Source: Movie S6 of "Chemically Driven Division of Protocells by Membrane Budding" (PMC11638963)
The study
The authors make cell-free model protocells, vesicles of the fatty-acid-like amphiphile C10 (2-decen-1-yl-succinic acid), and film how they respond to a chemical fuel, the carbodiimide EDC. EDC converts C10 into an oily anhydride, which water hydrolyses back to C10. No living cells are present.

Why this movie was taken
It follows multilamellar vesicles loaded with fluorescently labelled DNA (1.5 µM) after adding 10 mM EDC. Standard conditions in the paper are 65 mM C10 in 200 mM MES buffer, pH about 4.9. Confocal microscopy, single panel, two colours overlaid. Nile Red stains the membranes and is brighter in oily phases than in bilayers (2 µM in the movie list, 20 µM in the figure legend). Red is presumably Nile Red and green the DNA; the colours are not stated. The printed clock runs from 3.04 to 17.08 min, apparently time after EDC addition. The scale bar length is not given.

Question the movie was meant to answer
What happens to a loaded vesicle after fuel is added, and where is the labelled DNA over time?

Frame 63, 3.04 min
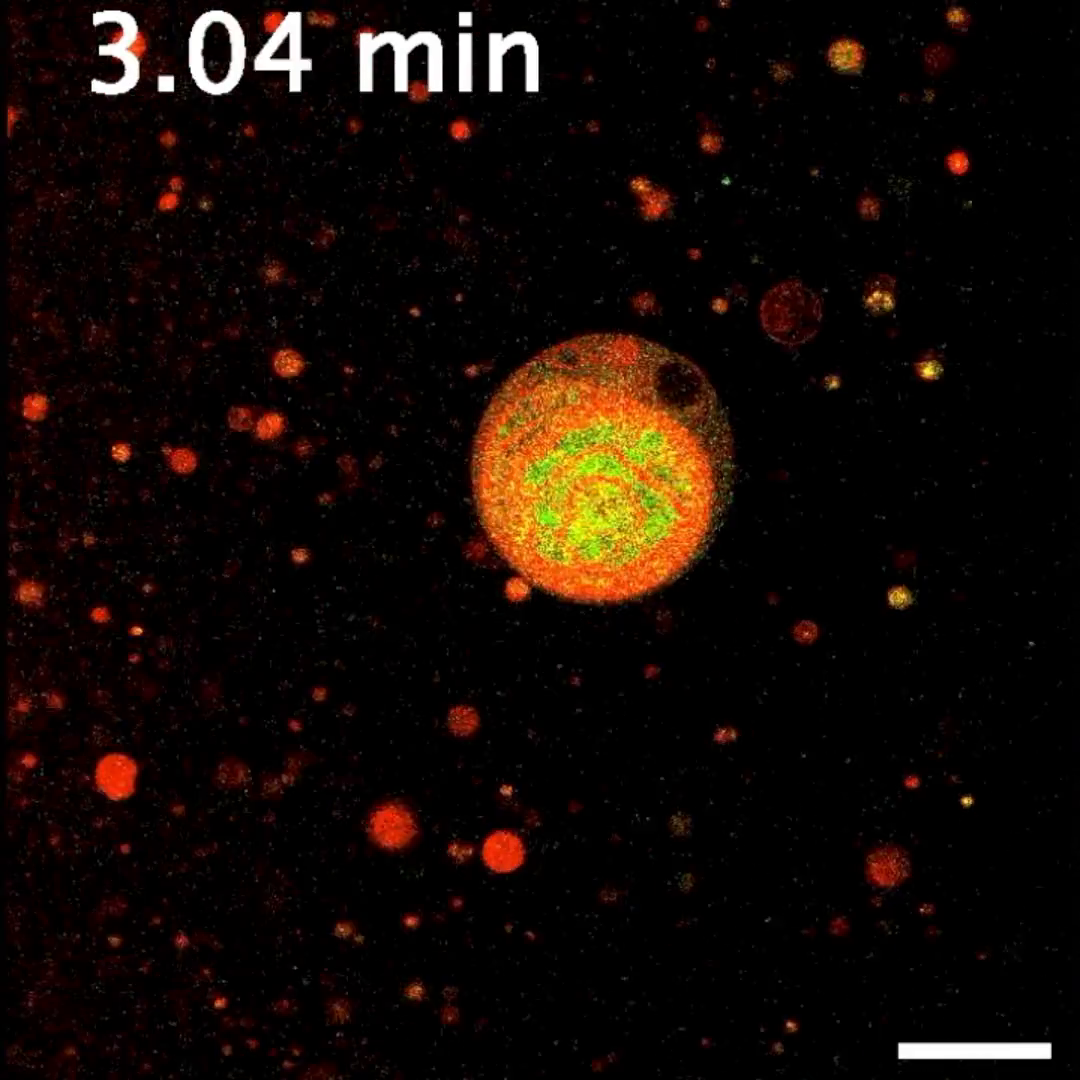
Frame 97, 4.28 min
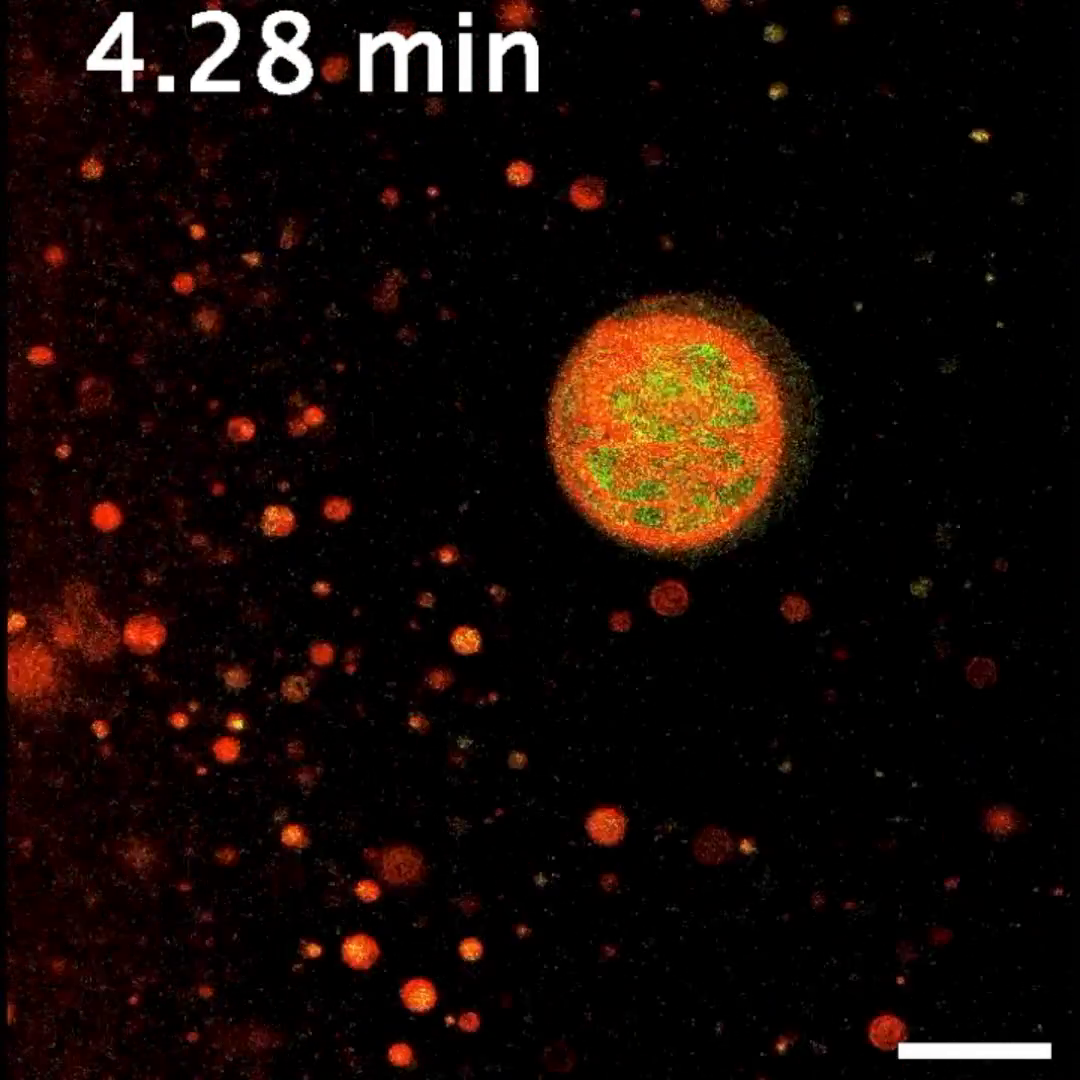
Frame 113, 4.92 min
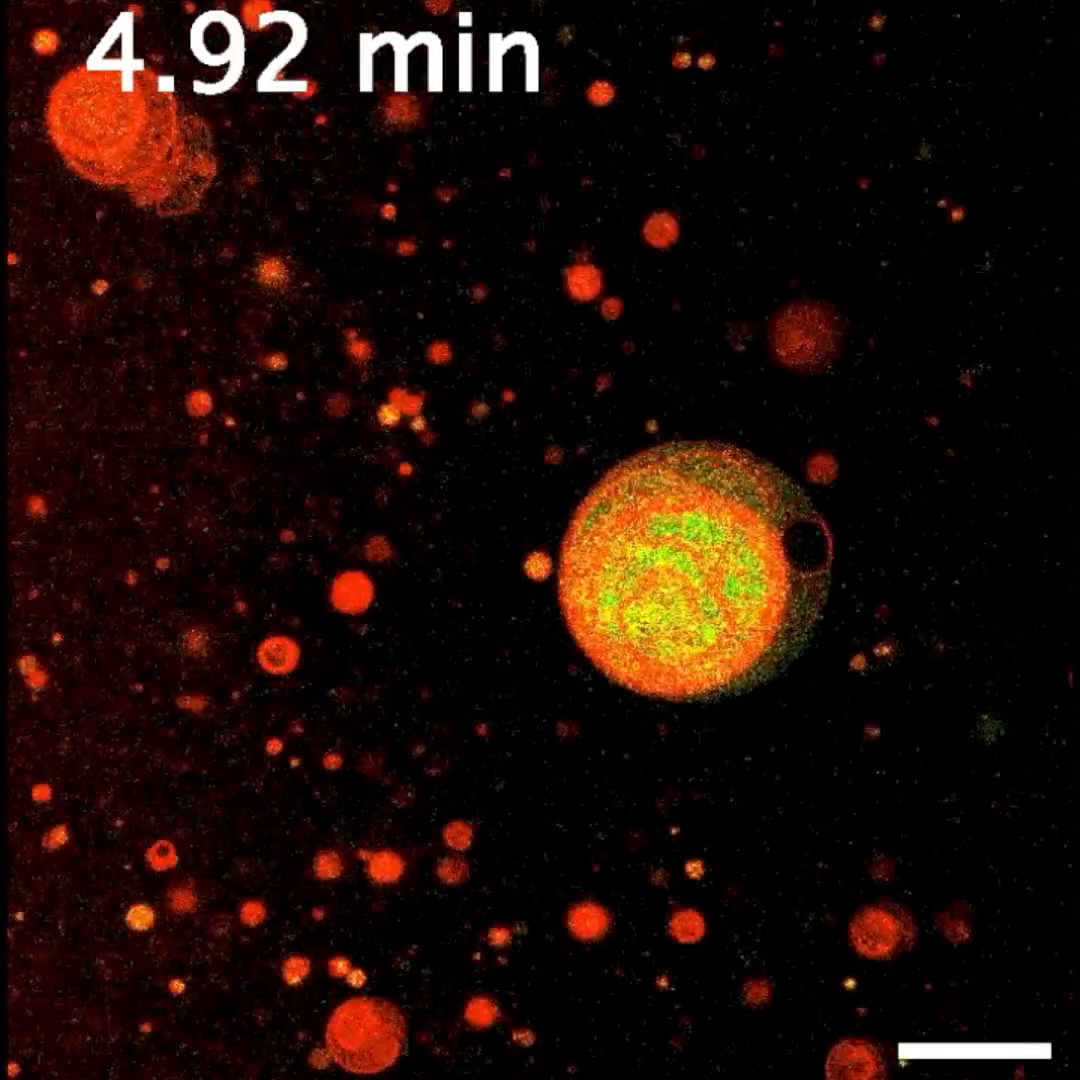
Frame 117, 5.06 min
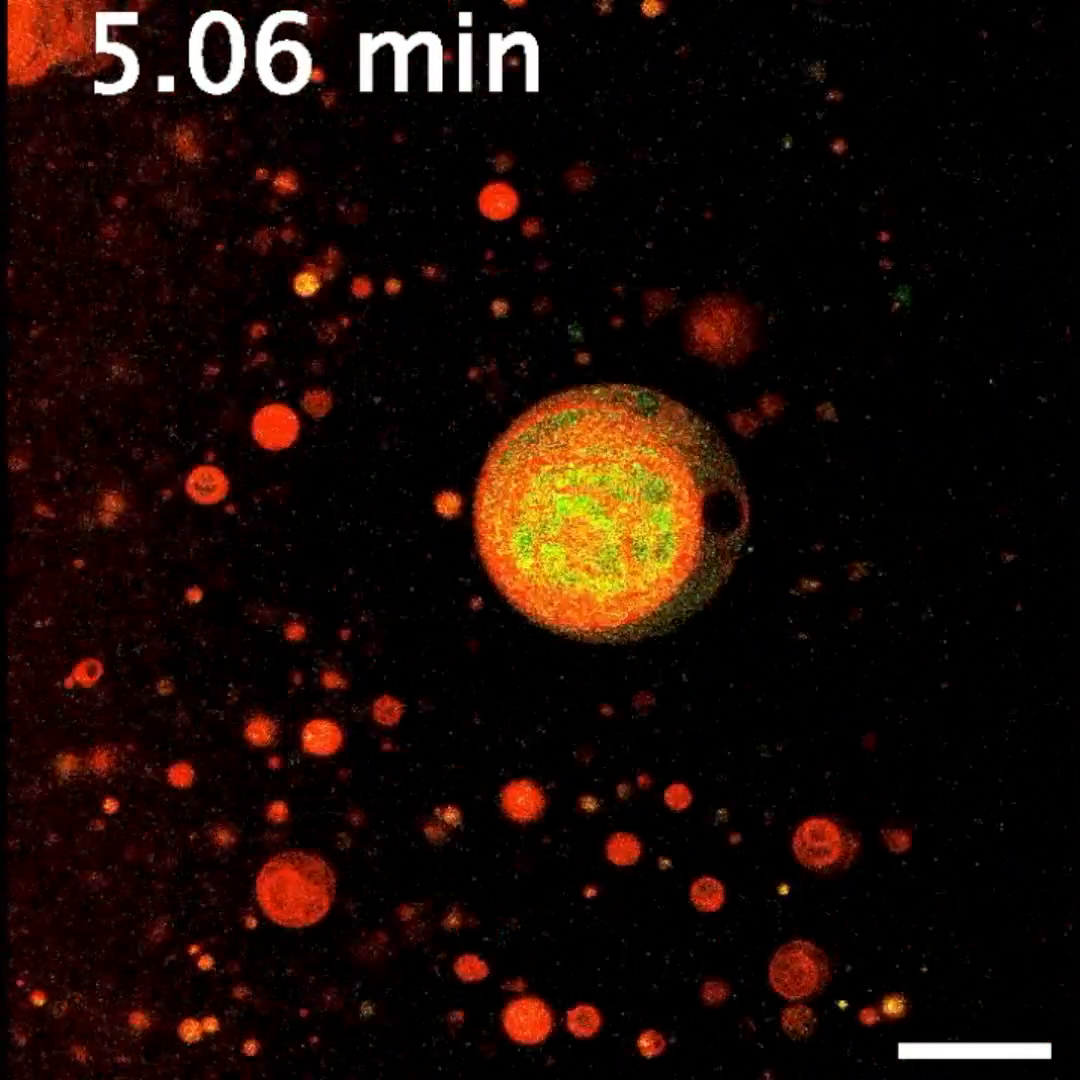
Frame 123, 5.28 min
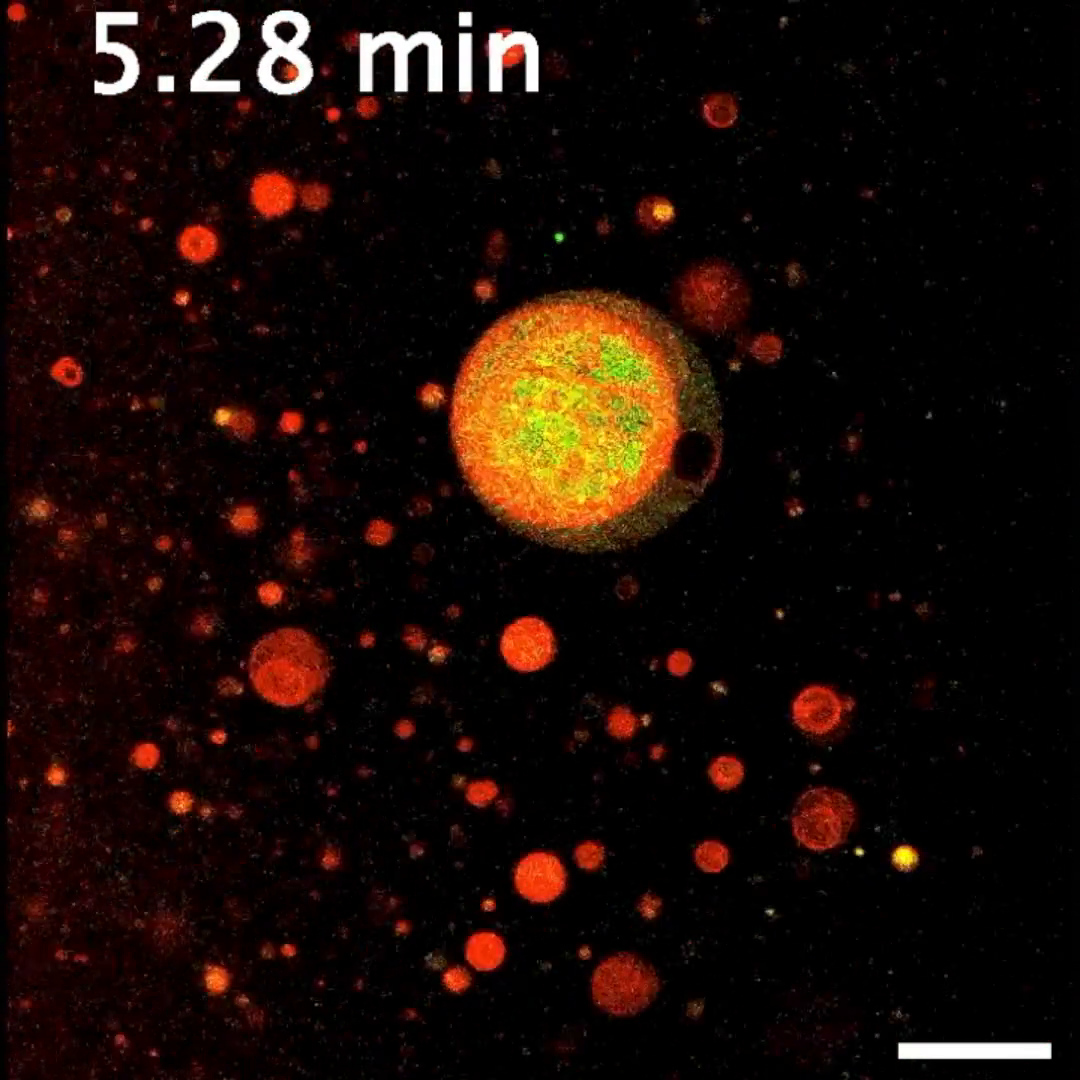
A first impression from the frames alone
The crescent keeps one fixed direction for about eight minutes while the other contents turn, then loses it. Seen: from 3.04 to about 11.2 min the dim DNA crescent lies on the same side in nearly every sampled frame. Meanwhile the Nile Red-lined cap moves from one end to the opposite end (3.04 to 3.58) and the empty compartment shifts around the rim. Later the DNA-rich outer space points in other directions (12.98, 14.10, 15.22). Rigid rolling, the explanation in the notes, should carry the crescent around too. Inference: something fixed in the laboratory frame (steady flow pressing the stack to one side, tilted settling, or a chemical gradient) may hold the stack off-centre inside a fluid envelope, until the parts become coupled or the shape changes. A channel offset is a less attractive alternative because small bodies show no matching fringe.

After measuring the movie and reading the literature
Rolling vesicle keeps its side pocket sideways
In one artificial vesicle, a dim DNA pocket stays on the right while other contents change places; this can be explained by the whole vesicle rolling about an axis that runs near the pocket, although the rolling was inferred from flat sections and not seen directly.

This is one vesicle in one movie, and the decisive tests (z-stack, rotated stage, stopped flow) cannot be run on it.

The loaded vesicle is a bright multilamellar stack sitting off-centre in a larger, dimmer envelope holding DNA. The first reader noticed that the dim crescent stays at the right while a cap and an empty compartment change places, and argued that rigid rolling ought to carry the crescent round.

The basic observation holds: the right rim is dimmer than the left in 111 of 111 frames from 63 to 283, while the cap goes top, bottom, top, bottom. It is not channel misregistration; 8,076 small-body measurements show sub-pixel offset. But 'fixed' is too strong. The direction wanders from +38 to -56 degrees, or +19 to -61 by a second, oppositely biased estimate. Nor is turning shown for eight minutes: landmarks turn in about frames 63-131, and texture is nearly still around 167-201.

The inference is not needed. A sphere rolling about an axis in the image plane moves equatorial features across the section and out of it, but leaves a feature at the pole in place. In frames 63-81 the compartment drops from upper to lower right with a much smaller change along the left-right axis (7 in-focus frames), weakening midway. Cap and compartment height vary together (r = 0.93, 28 autocorrelated frames), with steady section diameter. Texture of frames 63-67 best matches 113-117, suggesting a turn in about 1.8 minutes, and the vesicle then moves mainly along y relative to neighbours.

Several measurements go against this. In frames 111-131 the compartment stays visible near the rim, as in-plane turning would give. The texture match is weak: 5 of 45 comparisons exceed the 95% null, where about 2 are expected. Relative motion continues, then reverses, when the landmarks hardly turn, and few neighbour steps were usable. A direct compartment-crescent angle correlation was 0.10, though its detections were poor. I therefore put rolling at about 65%. Its cause, sense and contact with a wall are untested. A laboratory-frame force is not excluded.

The later loss of direction coincides with a sharp fall in section diameter and with the pocket breaking into lobes. Movies S3-S5 offer no comparable rolling vesicle. Fig. S19 shows off-centre stacks in loaded vesicles generally; I found no mention of rolling in the passages read. An ordinary mechanical explanation is enough, and the finding scores low.

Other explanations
(a) Stack held off-centre by a laboratory-frame force (flow, tilt, gradient) inside a fluid envelope, about 15%. For: right-sided in 111 of 111 frames; near-zero direct angle correlation. Against: measured relative motion is mainly along y, not x; its reversal did not flip the crescent; direction wanders by tens of degrees. Not excluded.
(b) Cap and compartment circulating in a non-rotating envelope or stack, about 12%. For: compartment slides along the rim in 111-131. Against: stack texture also changes quickly and may recur.
(c) Focus scanning or two separate compartments, about 5%. For: SI lists xyzt scanning; the compartment is not tracked continuously through 71-75 and 83-107. Against: steady diameter and cap and compartment changing together.
(d) Optical shading, ghost or channel offset, about 3%. Against: sub-pixel registration; membranes and lobes resolved inside the crescent region. Some larger neighbours do have off-centre halos or attached parts, not measured.

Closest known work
The only paper opened is the source, PMC11638963: same vesicle and off-centre stacks, no rotation analysis found. Left as new: at most a description of one vesicle apparently rolling. Seen only as search abstracts, not opened: PMC12931262 (stick-slip vesicle motion from an internal magnetic particle; driven externally), PMC5349612 (rotation tracking of cells rolling in shear; cells not vesicles), PMC12407311 (surface-rolling magnetic emulsion droplets; driven), PMC12198726 (simulated bottom-heavy particle near a wall in shear; solid particle).

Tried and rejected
First segmentation gave no output and was redone. In-plane compartment angle against crescent angle gave r = 0.10, p = 0.48, n = 54; counted as not supportive, but unreliable because many detections sit on the mask limit or are false minima and the compartment is masked from the crescent. For a check, frames with passing bodies (133, 141, 155, 157) were removed by hand before the r = 0.93 correlation. First neighbour-motion estimate had 4-5 early steps and was replaced by a check. Fringes on small bodies were looked at but not measured. Frames 1-61 are a title card and 455-525 and 543-601 held frames, so they were not used as data.

